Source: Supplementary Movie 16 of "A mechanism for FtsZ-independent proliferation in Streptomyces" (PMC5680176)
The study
The authors delete ftsZ, which encodes the tubulin-like division protein FtsZ, in the filamentous, branching bacterium Streptomyces venezuelae, and compare mutant and wild type during growth and after enzymatic or mechanical damage.

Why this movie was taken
It is one of the continuous-lysozyme experiments; lysozyme attacks the peptidoglycan cell wall. Mechanically made fragments of the ΔftsZ mutant were loaded into a CellASIC ONIX microfluidic chamber and grown in TSB medium at about 32 °C under constant flow. After a period of growth, lysozyme was supplied continuously in increasing concentrations (0, 1, 10, 100, then 1000 µg/ml); the times of the steps are not stated. Single panel, phase contrast, ×100 objective, no fluorescent marker. One image every 5 min, 145 frames (about 12 h if no frames were dropped). No clock or scale bar is seen in the two frames checked. The regularly spaced dark squares and the large straight-edged block keep their positions in both frames; the paper does not name them.

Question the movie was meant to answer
How do the mutant cells look and change over time under this treatment, and where and when do any changes occur?

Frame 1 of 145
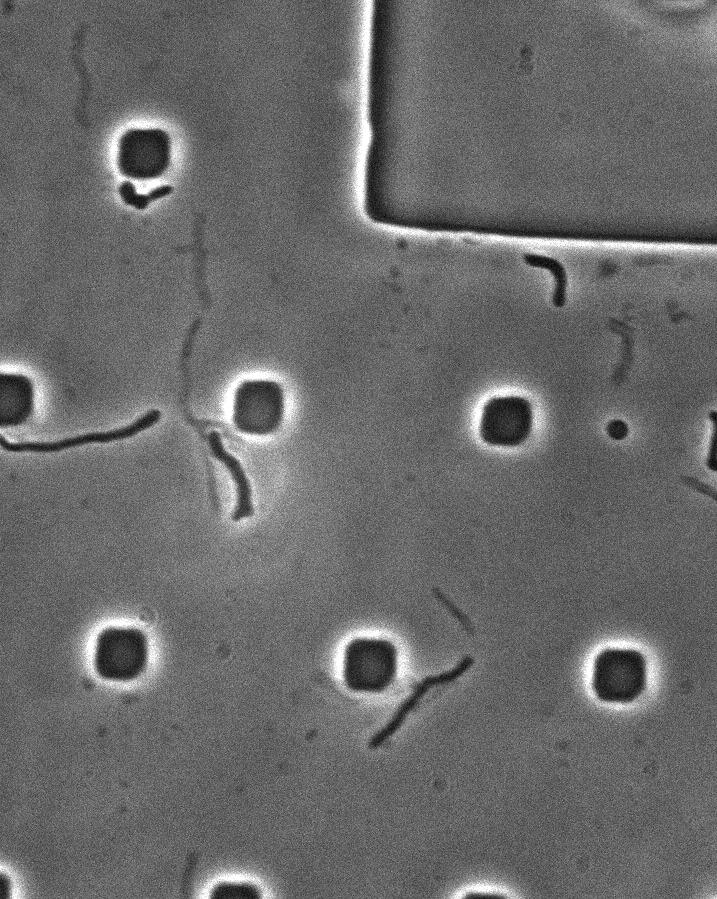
These are hyphal fragments of *Streptomyces venezuelae*, a bacterium that grows as branching filaments. Known from other work, hyphae extend at their tips, where DivIVA-based complexes direct new peptidoglycan synthesis, and branch by setting up new tips along the side wall. FtsZ normally builds the occasional cross-walls that divide the hypha into compartments, and later the septa that make spores. *Streptomyces* can grow without it, but a ΔftsZ hypha lacks FtsZ-built cross-walls, so one breach could in principle drain a long stretch of shared cytoplasm. The wall also holds turgor. Lysozyme cuts its glycan strands, so the rising dose will test whether damage kills whole filaments or stays local.

At the start, presumably before any lysozyme, several fragments hold dense cytoplasm, which makes them phase-dark: short bent rods, a longer filament and a kinked one that may carry a branch. Their survival implies that the broken ends were sealed somehow, though a still image cannot show how or whether they are growing. Pale filaments of similar shape are probably emptied wall ghosts from the shearing, though some may simply be out of focus. One small, dark, round body could be a wall-deficient cell or a hypha seen end-on.

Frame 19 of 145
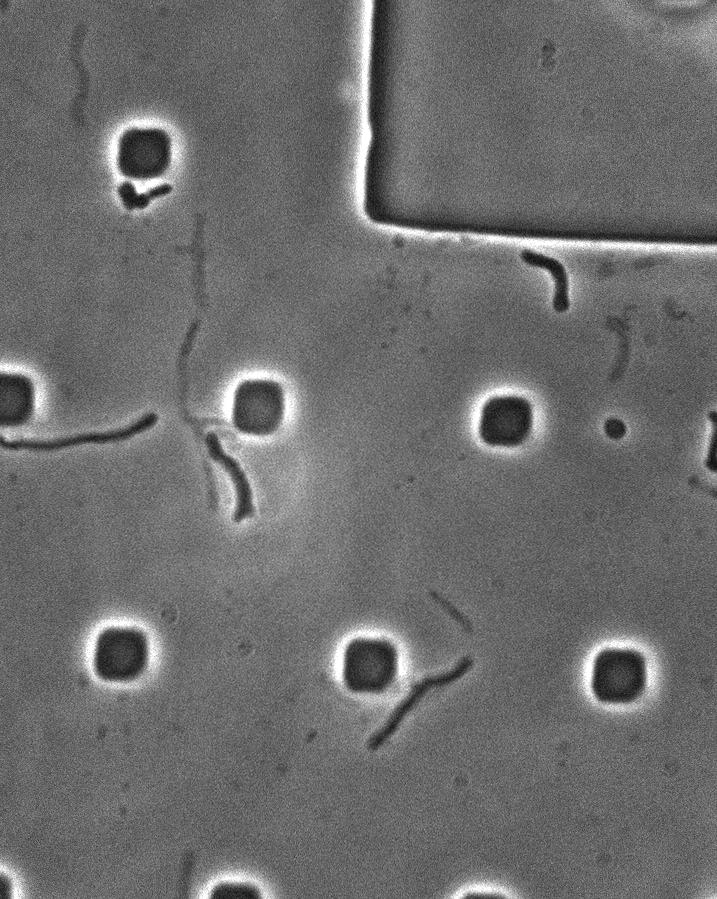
Over about 90 minutes the fragments stay mostly in a lag, and only one or two show the first hints of renewed wall growth. The bent fragment beside the large block is slightly longer, with a rounded, somewhat swollen lower end, which fits new envelope being added there. The compact fragment against the upper post may also be bulging a little, at the underside of its thick end. The small round body stays round and gains no growth pole, so nothing yet marks it as a living cell.

The long, kinked and stout filaments keep their length and remain phase-dark, so they have not drained. Shearing probably removed many established tips, and a fragment must assemble a new polar growth site before it can extend, which would explain the delay. The pale filaments have neither grown nor refilled, supporting their reading as empty ghosts. Nothing here looks like lysis.

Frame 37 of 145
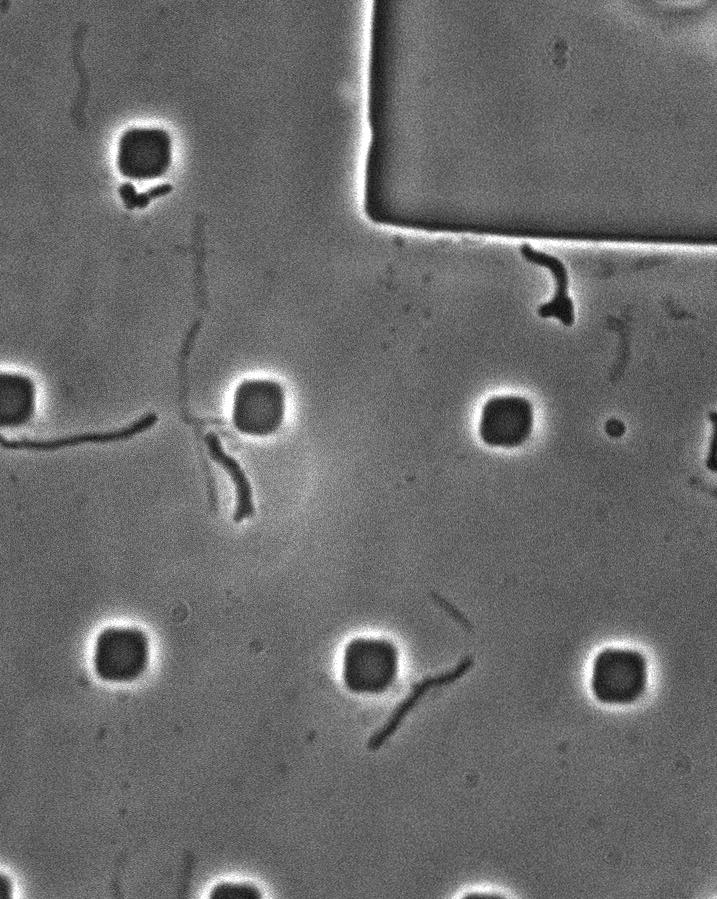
The bent fragment beside the large block is converting its swollen end into what look like two new growth poles. That end first rounds into a knob, then broadens over the middle of the interval, and by about three hours has split into two short, diverging lobes. The swelling was probably fairly unpolarised wall synthesis, as in spore germination, until growth material gathered at two sites; in other work, DivIVA clusters mark such sites. Lysozyme softening could also make a bulge, but the ordered split and the unswollen neighbours favour growth. The fragment's opposite end may have extended slightly too.

The lobes form without FtsZ, so choosing new growth sites does not need it here. The other dark fragments keep their length and most of their density, so recovery is very uneven: they may be in longer lag or unable to grow, but they have not drained. The small round body still forms no pole and looks slightly smaller and paler, which speaks against it being a growing cell.

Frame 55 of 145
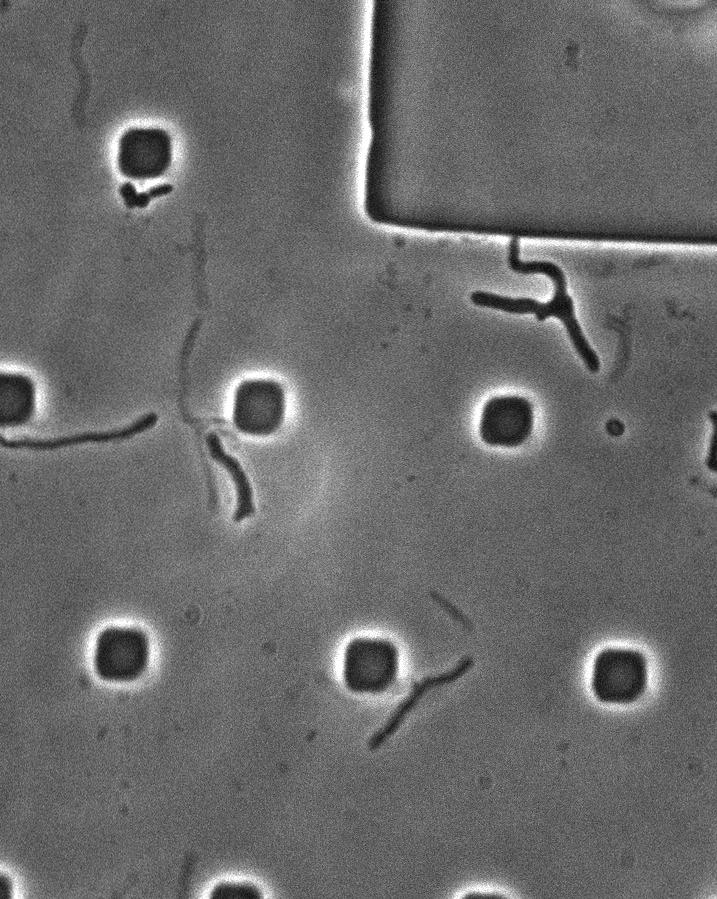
The bent fragment has left its lag and is growing as a small mycelium with at least three active poles. Both lobes at its swollen end have become hyphae of roughly even width, and their tips advance faster late in the interval than early on. The opposite end also extends, turning up to the block's edge, where its tip is lost to view. The curved older body between them keeps its shape, so new wall is being added mainly at the tips, as expected for DivIVA-directed growth. The speeding up probably reflects maturing tip complexes and more cytoplasm supplying them.

This settles the swelling as growth rather than lysozyme softening, and polar extension clearly does not need FtsZ. A small bump near the fork, under the leftward branch, could be a nascent or stalled branch site.

The other dark fragments and the round body still neither grow nor drain. With no bulging or lysis even at the tips, lysozyme is either absent or too dilute to cause visible damage.

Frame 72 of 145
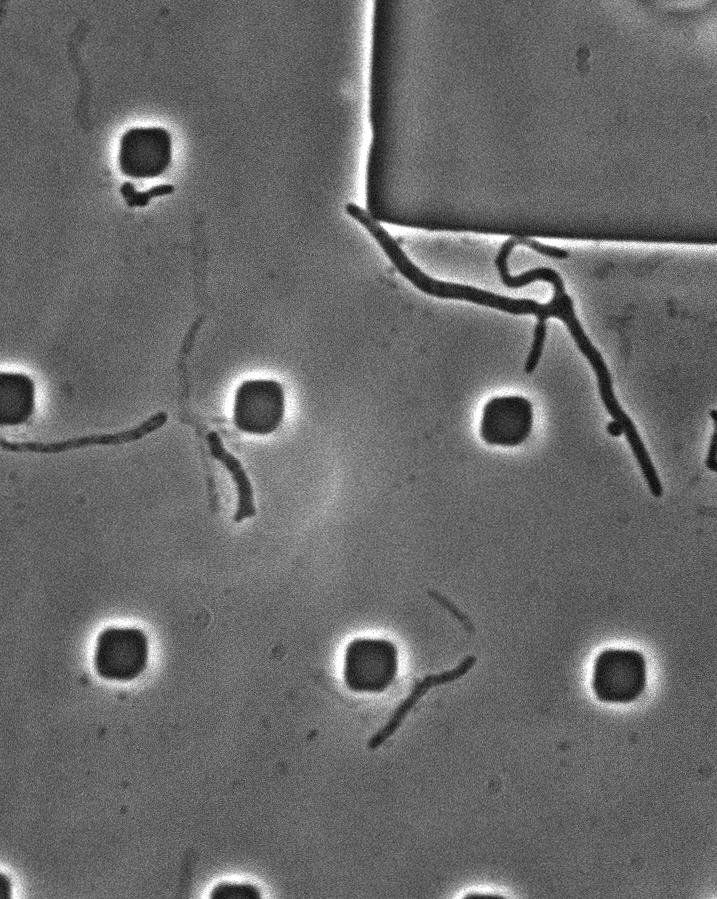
The young mycelium is now growing fast at several poles and has turned the small bump near its fork into a fourth hypha. That bump stayed stubby for the first 40 minutes or so, then lengthened quickly into a slim branch. It was therefore a delayed branch site, probably one that needed time to gather enough polar growth machinery.

The leftward tip reaches and passes the block's corner, and the downward tip passes the round body, which stays put and now only abuts the hypha. The end facing the block bends along its edge and re-emerges, while the neck behind it bows outward. Continued extension against an obstacle probably buckled this flexible part.

From roughly 4.8 h the structures that cannot renew their wall begin to fade: the stout fragment loses density steadily, the long one turns paler and grainier, and two pale ghosts thin in place. The kinked fragment hardly changes. Focus is not blurring, so a shared cause in the medium is likely, perhaps the first effective lysozyme, though nothing here reports the enzyme. The growing hyphae show no bulging or lysis, so their synthesis keeps up.

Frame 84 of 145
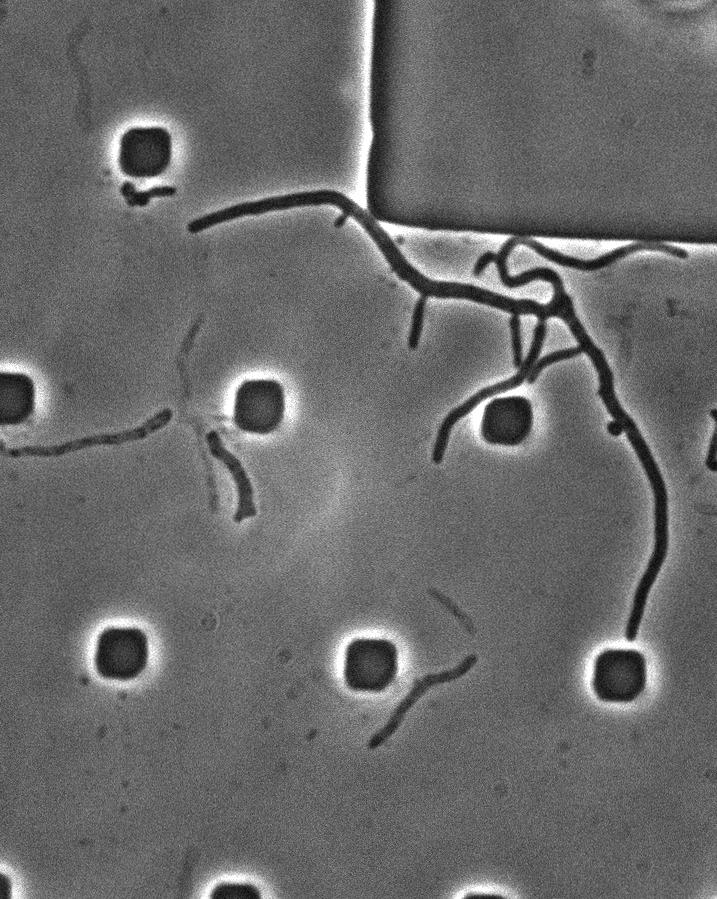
The mycelium is now moving into profuse lateral branching while its older tips keep extending. Within roughly 20 to 30 minutes, buds appear at the bend of the leftward hypha, near the fork, on the downward hypha and on the looped neck, followed by one near the block's corner. Most lengthen into slim branches, all well behind the tips. In other work, a growing tip leaves small DivIVA clusters behind, which enlarge in place and later start branches (PMC3297577); that probably happens here, and FtsZ is evidently not needed for it.

The main tips extend steadily. The fourth hypha bends around a post and grows on past it, and the downward tip has just reached another, so contact steers growth without stopping it.

The older fragments still do not grow, and the stout one goes on paling. One stretch of a pale ghost fades gradually in place until it is gone, which points to digestion of empty wall rather than flow carrying it off. Lysozyme is therefore probably present. The growing hyphae show no bulging or lysis, so any enzyme is not outpacing their wall synthesis.

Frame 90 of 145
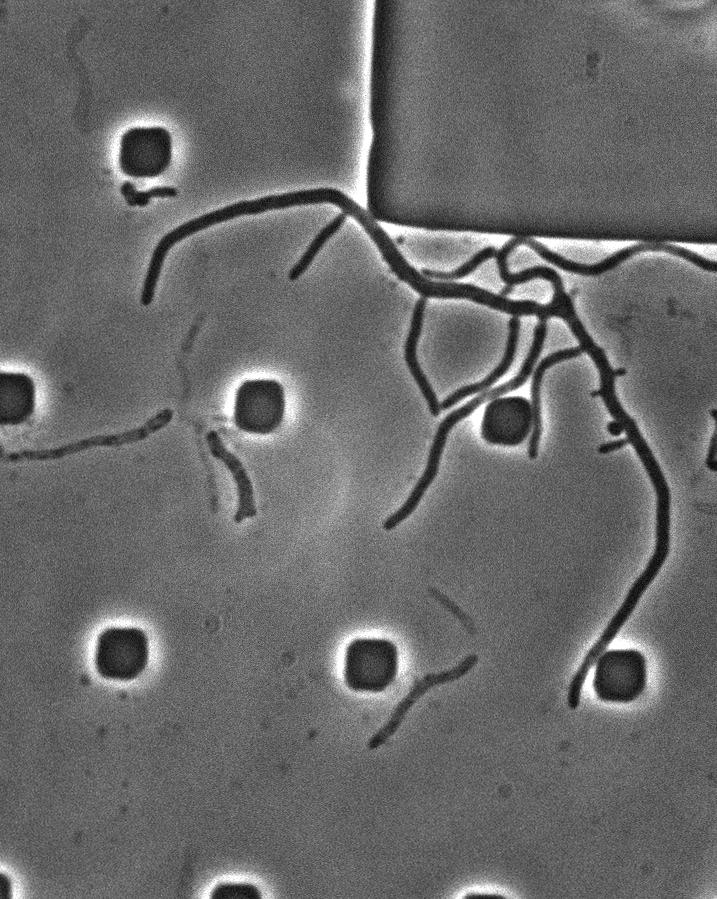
The mycelium is still filling in, with its older hyphae extending while the delayed branch sites behind them become new hyphae. Over about 30 minutes the three free leading tips advance by similar amounts, and the young branches keep nearly the same pace, so the shared cytoplasm can evidently supply many poles at once. The downward hypha, until now mostly unbranched, sets up new poles around the round body: a branch just below it emerges and lengthens, with shorter buds above it on both flanks.

On meeting the post, the downward tip slides along its face and grows past while the shaft behind shifts sideways, so the hypha is flexible and the tip keeps extending under load. The leftward tip turns sharply with no visible obstacle, perhaps because wall insertion became asymmetric at the pole. Two branches converge on the fourth hypha, one running alongside it; contact alone does not show fusion.

The older fragments do not grow, and the stout one continues its slow paling. No growing tip bulges or loses density, so whatever attacks these idle walls still has no visible effect on growing ones.

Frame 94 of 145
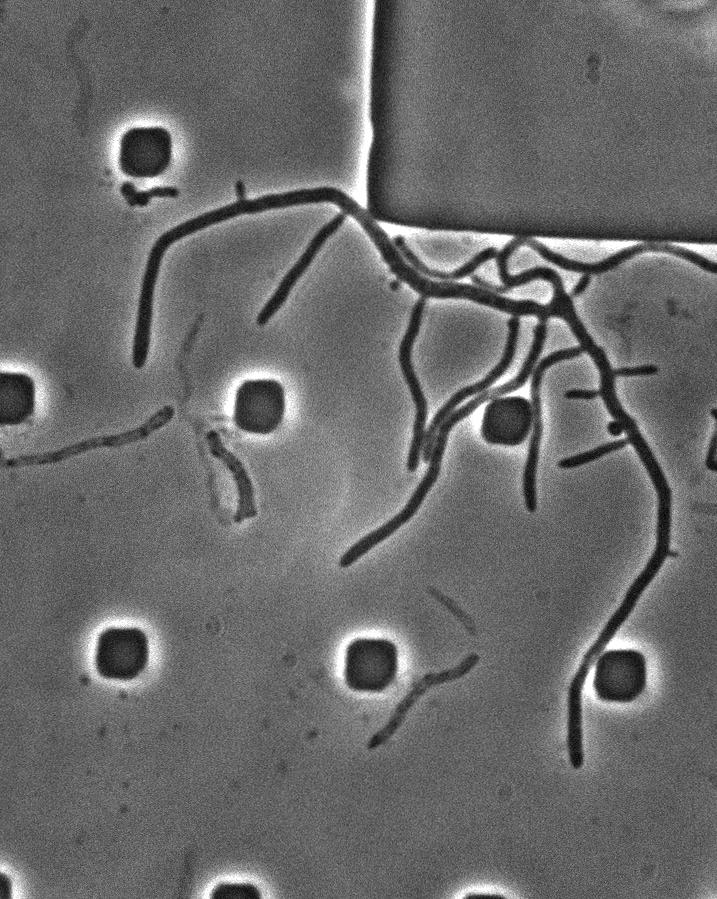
The mycelium keeps extending and branching without a visible pause. Its free main tips advance by nearly equal amounts over these 20 minutes, and the longer side branches almost keep pace. The buds flanking the downward hypha around the round body have become true branches. A new bud rises from the long leftward hypha, another at the bend of the downward one, and a short branch lengthens near the fork. These sites lie far behind the tips, supporting delayed maturation of poles in older wall.

Where two branches met beside the fourth hypha, both tips turn and grow on side by side. They therefore did not fuse; each kept its own growing pole and was probably steered by contact.

The short stout fragment now fades faster than before, its outline standing out against a greyer interior while focus stays constant, so it is probably losing contents. The leftward hypha is perhaps a shade broader just behind its tip, but no growing tip visibly balloons or loses density; lysozyme, if present, still does not breach actively growing wall.

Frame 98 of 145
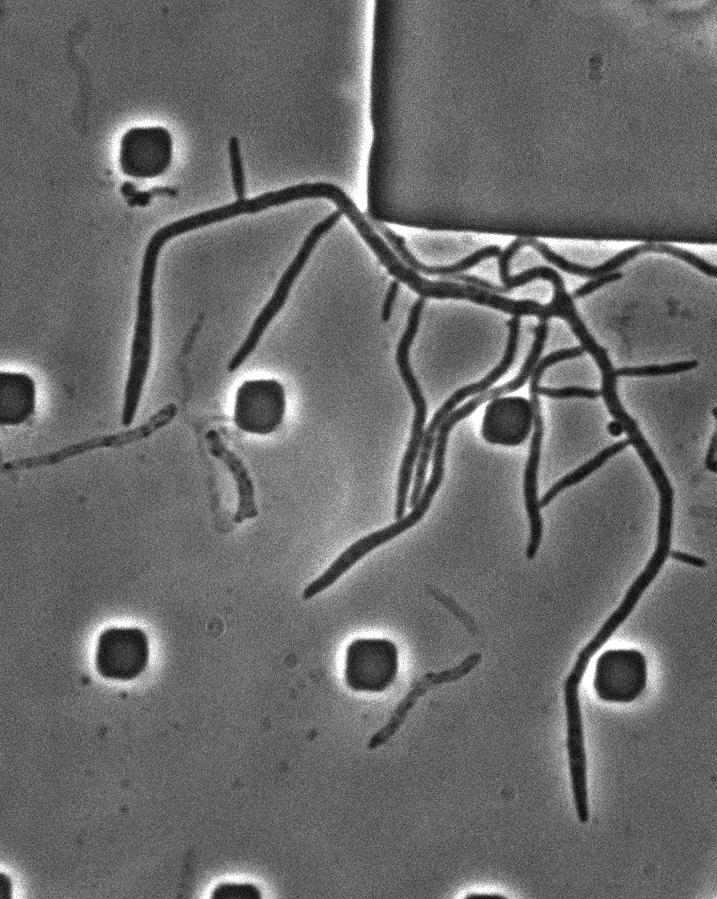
The mycelium keeps growing at nearly all its poles, but the leading tips have changed shape. The leftward, fourth and downward hyphae advance steadily over these 20 minutes, yet their blunt ends become tapered, and the stretch behind widens, to about 1.3 times its former width in the leftward hypha. All three change at about the same time, and non-growing fragments change too: the stout one is fading faster, and the compact one under the upper post becomes paler and thinner along its arm. A shared cause in the medium is therefore likely, possibly a higher lysozyme dose; an osmotic shift or other change in the medium could also do this. No hypha bursts or drains, so if this is enzyme damage, the tips are still compensating.

The buds of the last interval lengthen quickly into branches, on the leftward hypha, near the fork and at the bend of the downward one. Two branches beside the round body run into a neighbouring hypha, and the bundled branches close on the fourth hypha; contact still does not demonstrate fusion.

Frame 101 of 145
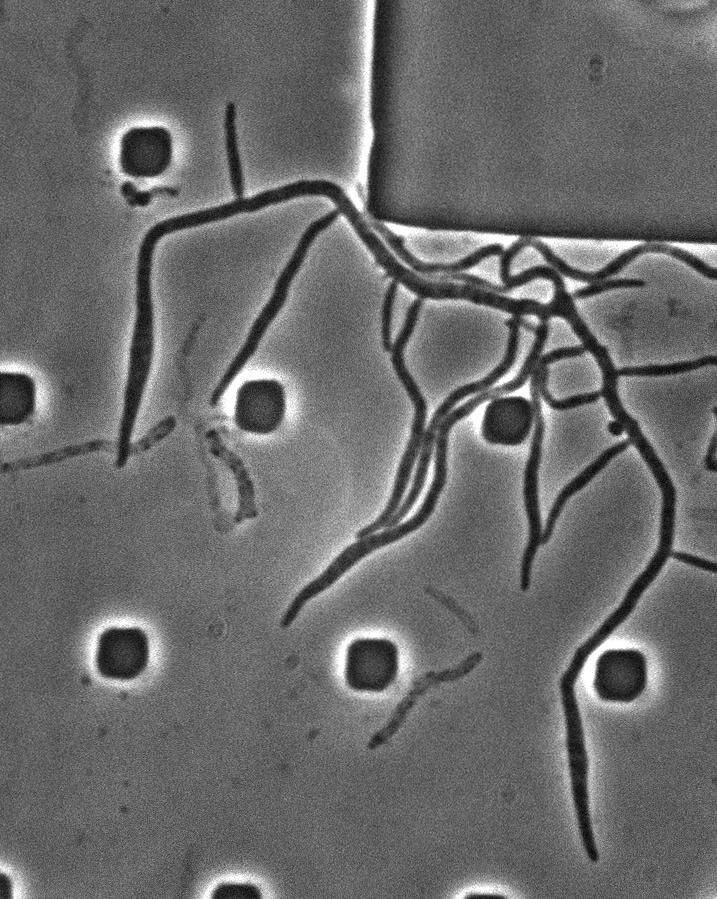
The mycelium keeps elongating at its tips while the wall just behind them yields sideways. Over about 15 minutes the leftward, fourth and downward tips advance steadily, leaving slimmer new hypha ahead of each widened stretch. The leftward stretch meanwhile broadens from about 1.3 to 1.7 times the hypha's earlier width, the other two by less. The swelling stays in one place, so it probably marks wall that was still young and pliable when conditions changed and that continues to stretch under turgor, while the poles build narrow tubes. A lysozyme step remains a plausible cause but is unproven. No growing hypha bursts or drains.

The leftward tip crosses the old long fragment, which has turned pale and patchy, so it has probably lost much of its contents. The two branches that hit a neighbour beside the round body keep growing: the upper one bends and its tip appears to turn back along that hypha, while the lower one curves and runs down beside it. The bundled branches likewise turn along the fourth hypha. These contacts redirect growth, with no sign of fusion.

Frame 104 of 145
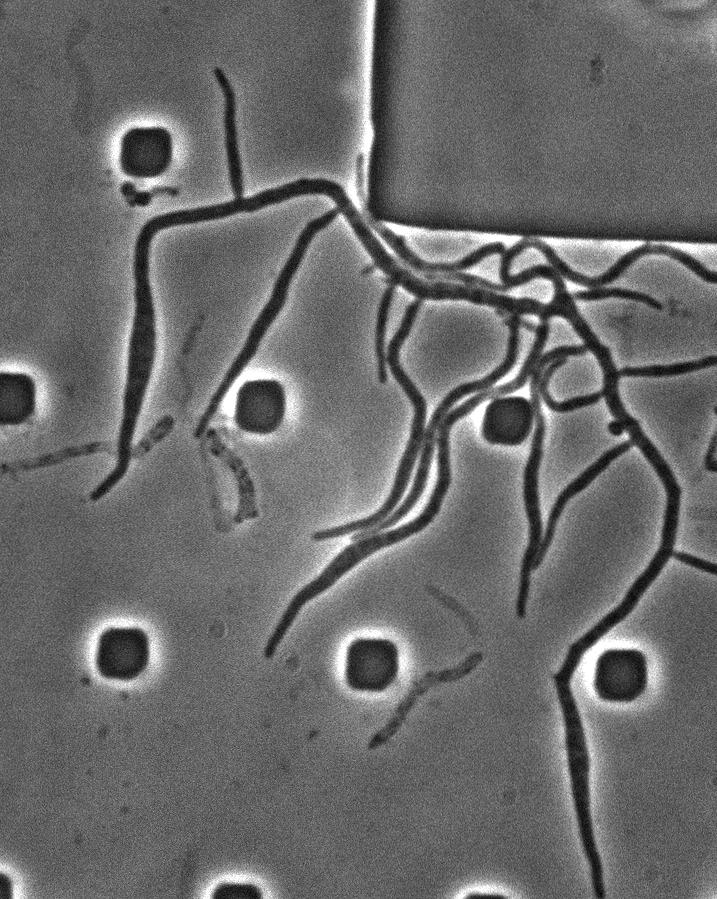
The mycelium is still extending at nearly all its poles, but several tips are changing course. Over about 15 minutes the leftward, fourth and downward hyphae advance by similar amounts, leaving slim new wall ahead of the swollen stretches. The leftward tip kinks just past the faded long fragment, perhaps from contact. The upward branch bends in open space and another arcs away beneath the block, so those poles are probably inserting wall unevenly. Lysozyme stress could cause this, though such wandering also occurs in normal growth.

The leftward swelling is slightly fuller again, and some side branches now show mild widening too, so young side wall is yielding in more places than behind the three leading tips.

A bundled branch leaves the fourth hypha and grows freely, confirming that it stayed separate. By the round body, one deflected branch appears to curl back toward its parent. No growing hypha bursts or drains.

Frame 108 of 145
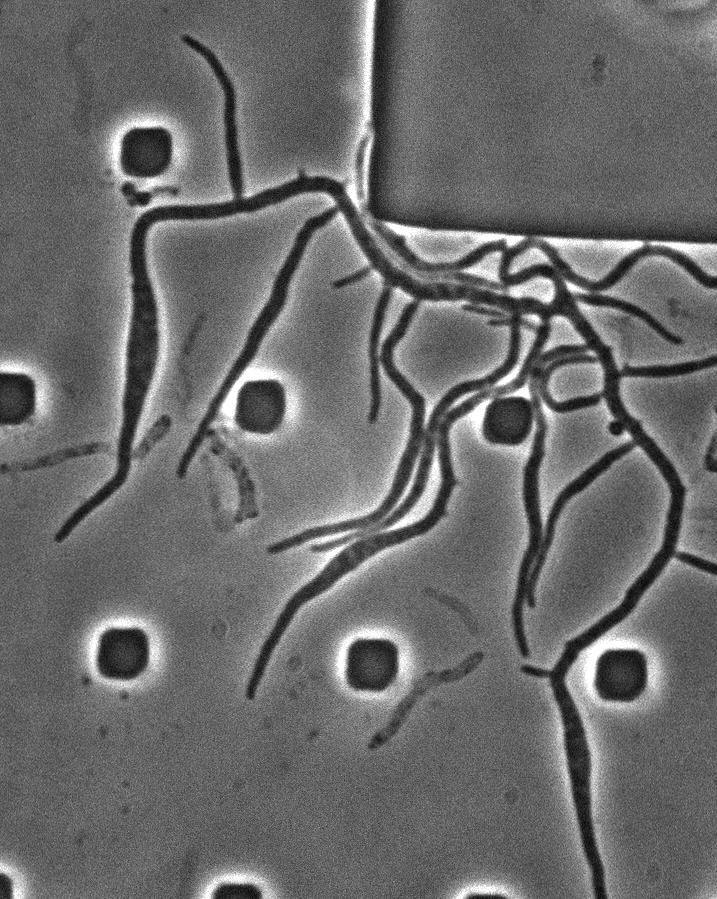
The young side wall is still yielding sideways while the poles keep building narrow tubes. Over about 20 minutes the leftward swelling grows to more than twice the hypha's original width and the downward one widens a little, the fourth only slightly, yet slim tips ahead of them advance by another few hypha-widths. The widening is steady rather than sudden. Lysozyme thinning the wall against turgor probably explains it best, though misplaced lateral wall synthesis could also contribute. The swollen stretches look greyer and mottled, perhaps from altered cytoplasm, although phase contrast can also lighten the middle of a wide cell. None bursts or drains.

Branching continues too. A nub where the downward hypha rounds the post becomes a short branch, the stub near the fork lengthens, and small bumps appear on the leftward and fourth hyphae. Several sites lie upstream of swellings, so older wall is still able to establish poles. The upward and block-side branches keep curving in open space.

